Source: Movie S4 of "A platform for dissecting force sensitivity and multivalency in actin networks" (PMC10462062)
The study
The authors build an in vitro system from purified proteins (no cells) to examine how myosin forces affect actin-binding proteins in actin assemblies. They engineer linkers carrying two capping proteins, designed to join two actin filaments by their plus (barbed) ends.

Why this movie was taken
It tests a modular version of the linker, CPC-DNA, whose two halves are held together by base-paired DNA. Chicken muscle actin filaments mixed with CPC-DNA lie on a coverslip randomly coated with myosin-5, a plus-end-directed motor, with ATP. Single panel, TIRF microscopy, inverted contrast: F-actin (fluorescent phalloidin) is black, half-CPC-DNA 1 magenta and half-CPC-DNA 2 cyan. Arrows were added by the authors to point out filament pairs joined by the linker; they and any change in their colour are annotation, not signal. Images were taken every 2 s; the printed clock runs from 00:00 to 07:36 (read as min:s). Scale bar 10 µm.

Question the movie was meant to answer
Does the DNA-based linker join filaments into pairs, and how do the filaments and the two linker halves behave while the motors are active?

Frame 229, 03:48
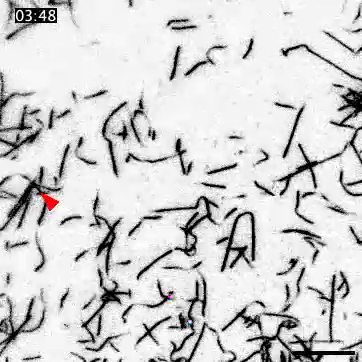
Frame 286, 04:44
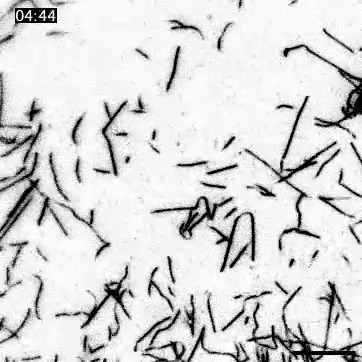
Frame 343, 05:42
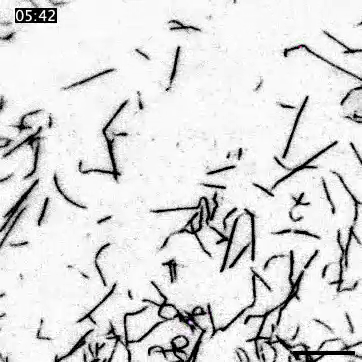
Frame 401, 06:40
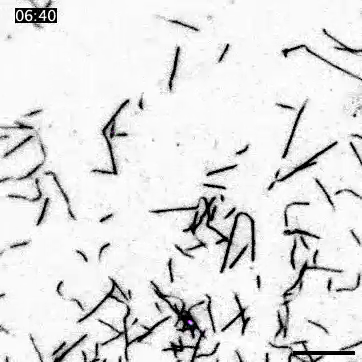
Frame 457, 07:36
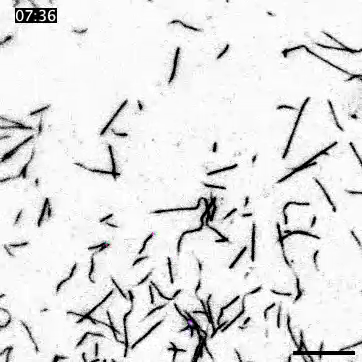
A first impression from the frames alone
A linker-carrying filament end appears to gain a partner during motility, then both straighten as one unit. Seen: half-CPC-DNA 1 sits at a free filament end at 06:54. A second filament continues from that spot by 07:02-07:04, and the shallow bend becomes a nearly straight line by 07:12. Known: CPC-DNA has two capping proteins, so one already bound to a plus end could capture another. Inference: pairing may occur on the motor surface as gliding brings plus ends together, not only during premixing, with tension following within seconds. The partner may already have been attached but above the TIRF field. The long arm's far end lies in the tangle, which could hold it in place of motors.

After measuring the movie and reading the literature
Partner filament swings into view; capture not shown
In one event, a second actin filament appears beside a linker-tagged filament end and the two then pull straight; whether it was just caught or was already attached and dropped into the thin lit layer at the glass cannot be decided from these frames, though the second is more likely.

The missing test comes first. To say whether the linker caught a new filament or an existing partner came into view, one must know whether the partner was attached before 06:56. That needs epifluorescence or raw channels, which I lack. A substitute, looking for faint out-of-focus light from the arm at frames 401-415, found none beyond background. This supports neither reading.

What is seen, in one event. A weak linker signal sits at a filament end by 06:54. The end is crowded: a short filament overlies the long arm, and the signal first lies at the short filament's tip. The second arm appears at 06:56, earlier than the reader said, going from almost no actin to an arm about 4 µm long in one 2 s step and touching the long arm at once. A 1.4 µm gap shows at 06:58, then contact. The angle opens from 118-131 degrees to 172, relaxes to 151-159, and settles at 172-180 from 07:12 until rupture at 07:26-07:28.

Why prior pairing is favoured, at about 60%. The arm did not visibly glide in. The joined pair's other arm nearly vanishes at 07:10 and returns, so parts of a linked pair leave the lit layer. In S1, of three arrowed events examined from before their arrows, one pair lands already V-shaped and is straight 2 s later, one partner appears, disappears and reappears at a linker-tagged end, and one is ambiguous. The protocol pairs filaments before imaging and washes (stated for the protein linker).

What counts against it. The arm is never seen earlier and leaves no haze. There is a gap, and the linker spot is offset. In S1 the linker is absent in frame 355 while two filaments lie apart, and dimmer when the partner is hidden, so that partner may truly have left. Capture of a landing filament remains possible, about 20%; capture by surface gliding, the reader's version, is unlikely because no filament approaches and the one nearby candidate stayed where it was. There is no half-linker control: S2 is too dense.

The pair is already published as the montage in Fig. 1E, with both linker halves at the bent joint from its first panel, and Fig. 1B shows the same straightening. Only the arrival is unplotted. Five searches found no report of such capture, and this single event does not supply one. Tension is inferred from shape and rupture, and polarity is unmarked.

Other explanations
(a) Capture of a landing filament: an unlinked filament drops beside the end and the linker catches it between 06:56 and 07:02. FOR: nothing seen before 06:56, no haze, gap at 06:58. AGAINST: needs landing and plus-end contact together; few free ends after the wash (0.6 nM in the mix is the paper's estimate). About 20%.
(b) Capture during surface gliding, as the first reader proposed: AGAINST: no separate filament approaches; the arm covers about 4 µm in 2 s; the one nearby candidate stays put. About 5%.
(c) Linker first joins the left arm to the short overlying filament, or the long arm only overlaps by chance. FOR: spot at the short filament's end at 06:56-06:58. AGAINST: the short filament swings away while left and long arms stay in line with the spot until abrupt separation; both halves are at the joint in Fig. 1E. About 15%.
(d) Artefact: the 06:54 magenta is partly arrow fringe; the actin arm is well above background (22.8 against 7-10). Rejected for the arm.

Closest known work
PMC10462062 (source, opened): nearest; plots the same pair in Fig. 1E and the same slack-to-straight change in Fig. 1B. Left as new: only the arm's arrival at 06:56-07:00, in one event, undecided as to cause.
PMC13233326 (opened, search passages only): myosin load on actin in modified gliding assays; the passages use biotin-anchored or dual-motor filaments, no linked pairs found there.
PMC4660045 (not opened, abstract only): capping protein and formin at one barbed end; not two filaments joined.
Five searches returned no paper on real-time capture of a second plus end by a two-headed capping linker; a limited search.

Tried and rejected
- A curved filament landing at frames 409-415 about 4 µm to the left: still there at 417-423, so not the partner.
- Left arm already attached, back to frame 385: not seen. Faint haze before landing: none. This does not help the best reading.
- The other two S4 arrows appearing mid-movie (frames 85, 127): too crowded.
- S1 event from frame 151: ambiguous, overlapping filaments.
- S2 as half-linker negative control: too dense.
- Fig. 1E time labels could not be matched exactly to the movie clock; not relied on.
- My first draft called the S1 blinking partner decisive; the missing linker at frame 355 and its dimming make that too strong, withdrawn.

